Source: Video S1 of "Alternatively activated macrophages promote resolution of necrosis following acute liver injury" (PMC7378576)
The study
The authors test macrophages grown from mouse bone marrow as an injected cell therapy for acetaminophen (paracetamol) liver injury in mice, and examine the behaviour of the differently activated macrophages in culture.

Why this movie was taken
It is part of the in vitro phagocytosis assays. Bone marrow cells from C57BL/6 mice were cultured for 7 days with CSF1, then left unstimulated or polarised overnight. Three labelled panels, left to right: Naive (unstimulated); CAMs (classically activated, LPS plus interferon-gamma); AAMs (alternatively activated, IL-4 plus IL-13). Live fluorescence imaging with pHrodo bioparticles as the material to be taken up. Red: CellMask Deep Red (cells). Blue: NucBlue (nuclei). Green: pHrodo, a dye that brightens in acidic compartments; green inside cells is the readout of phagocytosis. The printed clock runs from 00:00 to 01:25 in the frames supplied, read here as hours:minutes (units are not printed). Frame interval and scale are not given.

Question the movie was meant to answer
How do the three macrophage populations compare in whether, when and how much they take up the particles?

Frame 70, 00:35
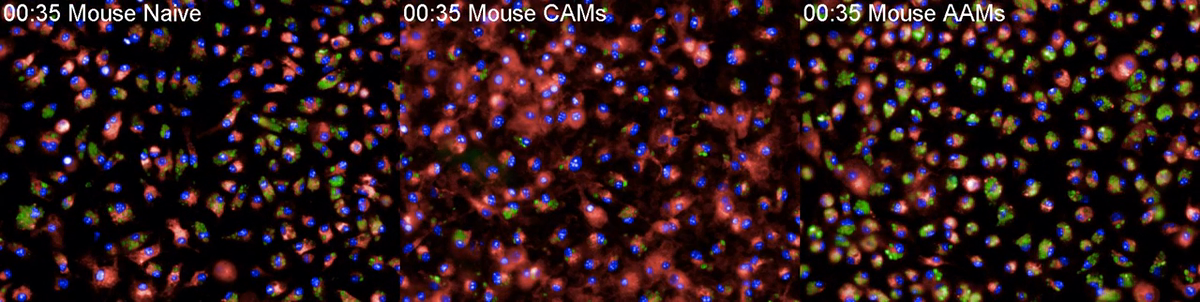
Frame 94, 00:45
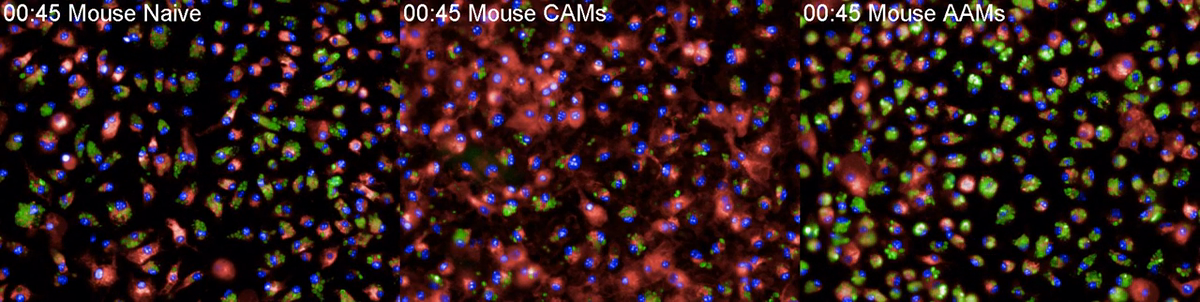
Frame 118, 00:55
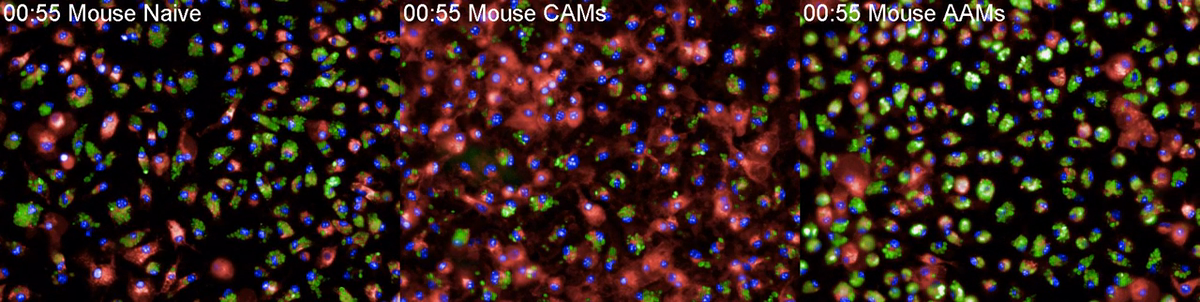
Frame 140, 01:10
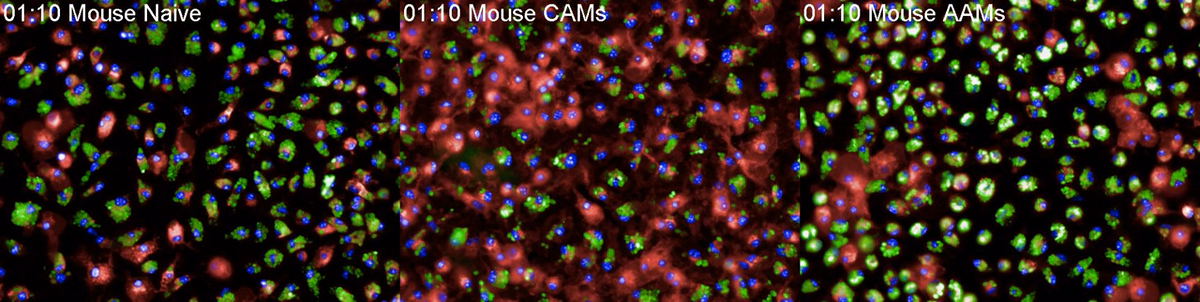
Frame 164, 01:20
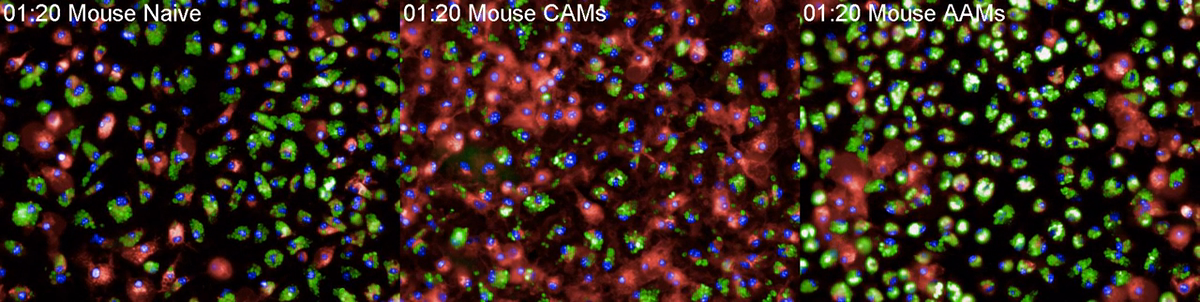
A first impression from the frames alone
AAM failures gather in two growing patches, with neighbours joining one after another. One loaded AAM balloons by 00:35. A small touching AAM loses its pHrodo by 00:50, a packed neighbour by 01:00, another by 01:10 and another by 01:20, until several nuclei share one CellMask-positive sheet. A second patch of touching AAMs forms by 00:40 and gains a member by 00:55. Most AAMs in the middle of the field stay loaded and compact. Inference: the clustering in space with delays of 5 to 15 minutes suggests damage passing between contacting cells, for example by lipid peroxidation or released contents, or a shared local stress. A heavily loaded AAM among the failures survives, so any spread is selective.

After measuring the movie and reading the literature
Dying macrophages cluster, but spreading is unproven
In one field of IL-4/IL-13-treated mouse macrophages eating yeast particles, 15 of about 169 cells abruptly lost their particle signal and filled with membrane dye, and they lay closer together than chance predicts, but the movie cannot show that one failure caused the next.

The tests that the causal claim needs came out null or cannot be run. If failure passed between cells, neighbours should fail close in time beyond what their positions predict. Knox tests were null in six of six settings, order permutation gave p=0.19, and p=0.975 with five ambiguous cells added. Simulated contagion was detected in at most 35% of runs, so this neither supports nor excludes spread. Death dyes, inhibitors and a second AAM field are unavailable.

What is seen is real. In the AAM panel, 15 of about 169 cells change abruptly between samples 5 min apart: pHrodo disappears where it was present, the cell swells and fills with CellMask, and the nucleus stays. In 13 of 13 measurable cells the CellMask jump exceeded the population's 95th percentile. Drift, focus and splicing do not explain it. Lytic death is the simplest reading, but it is inferred.

The failures cluster: 19 pairs within 50 px against 6.3 expected (p=0.0004), and either patch can be dropped (p=0.0008 and 0.0024). Ten of 15 belong to the reader's two sheets, and its times are correct apart from a missed 45-min cell. Curation was unblinded, and the p values describe one field.

Place offers an ordinary explanation for part of this. Failing cells lie nearer the left and right panel edges (55 versus 112 px, p=0.002), and matching on that raises the expectation to 10.2 pairs against 17 observed on tracked cells (p=0.024; under 30 px, p=0.0545). They were already dimmer in CellMask at time zero (p=0.004), although this weakens without the right patch (p=0.044), and that brightness is patchy. Neither factor removes the clustering, so neighbour influence stays possible. Failure risk beside a failed cell is 4/122 against 11/1587 cell-samples, but fixed patches would also give this; 6 events had an earlier-failed close neighbour and 5 a later-failing one, and 18 close neighbours survived. Overload is an unlikely cause (median load percentile about 0.27), and fusion fits poorly.

The pattern did not repeat: 7 of 153 naive cells fail without significant clustering, CAMs hold a CellMask sheet at 00:00, and the human movie gave no verified event with an insensitive detector.

The paper does not discuss it; Fig. 4, Fig. S11 and Methods concern uptake, and "live" means NucBlue-positive. The nearest opened paper is ferroptotic trigger waves in RPE cells. What is left as new is a spatial clustering of failures in one AAM field, cause untested.

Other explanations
1. Damage passing between touching cells: about 20-25%. For: raised risk near failed cells (4/122 vs 11/1587); outward order by eye. Against: Knox and order tests null; 18 close neighbours survive against 7 failing; the 45-min failure is remote from the seed. Power too low to exclude it.
2. Uneven light, substrate, plating or flow across the field, the reader's own refuting case: included in the best explanation. For: lateral-edge bias p=0.002. Against: median cell green at 35 min is flat (46-49) in five x-bands, though at 85 min the bands are 73, 81, 89, 73, 68, lower at the sides.
3. IL-4-driven fusion into a multinucleate sheet: about 5%. Against: load vanishes within 5 min, nuclei stay put, outlines stay visible; naive cells balloon too.
4. Particle overload: unlikely as the main cause; median load percentile about 0.27, range 0.01-0.86.
5. Focus, drift, splicing, bleaching: not the cause of the switch. Late panel shifts are mostly under 2 px, sharpness does not fall, neighbours keep brightening.
6. Particle exocytosis: does not explain the simultaneous CellMask gain and swelling (inference).

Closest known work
Nearest opened: PMC11639682 (passages): ferroptosis spreads through human RPE cells at about 5.5 um/min and crosses gaps without contact. Same: neighbouring cells fail in time order. Differs: induced, mm scale, chemically tested, not macrophages taking up particles.
PMC12320229 (passages): IL-4 bone marrow macrophages are the most sensitive to iron-induced ferroptosis of the subtypes compared. Same cell type; no particles or spatial analysis in the passages read.
PMC9862770 (passages): serial particle uptake including zymosan; no spatial death in the passages.
Not opened, abstract openings only: PMC10987646 and PMC10307626 (NINJ1 membrane rupture); PMC7210277 (M. tuberculosis contact damage and pyroptosis). PMC7644276 could not be opened.
Left as new: only that abrupt failures cluster in space in one field of AAMs taking up zymosan; no mechanism.

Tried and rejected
Automatic detection alone (7 of 15 curated AAM events, 0 naive, 3 false human hits): too insensitive for counting. "Contagion rank" test (mean 0.33, p=0.012) set aside because fixed patches also produce it; naive gave 0.52 (p=0.59). CAM failures not counted. Scale is unknown, so no speed. Could not be run: death dye, inhibitors, low density, a second AAM field. Curation was by one observer, not blinded to position or to the reader's patches, which could inflate clustering.

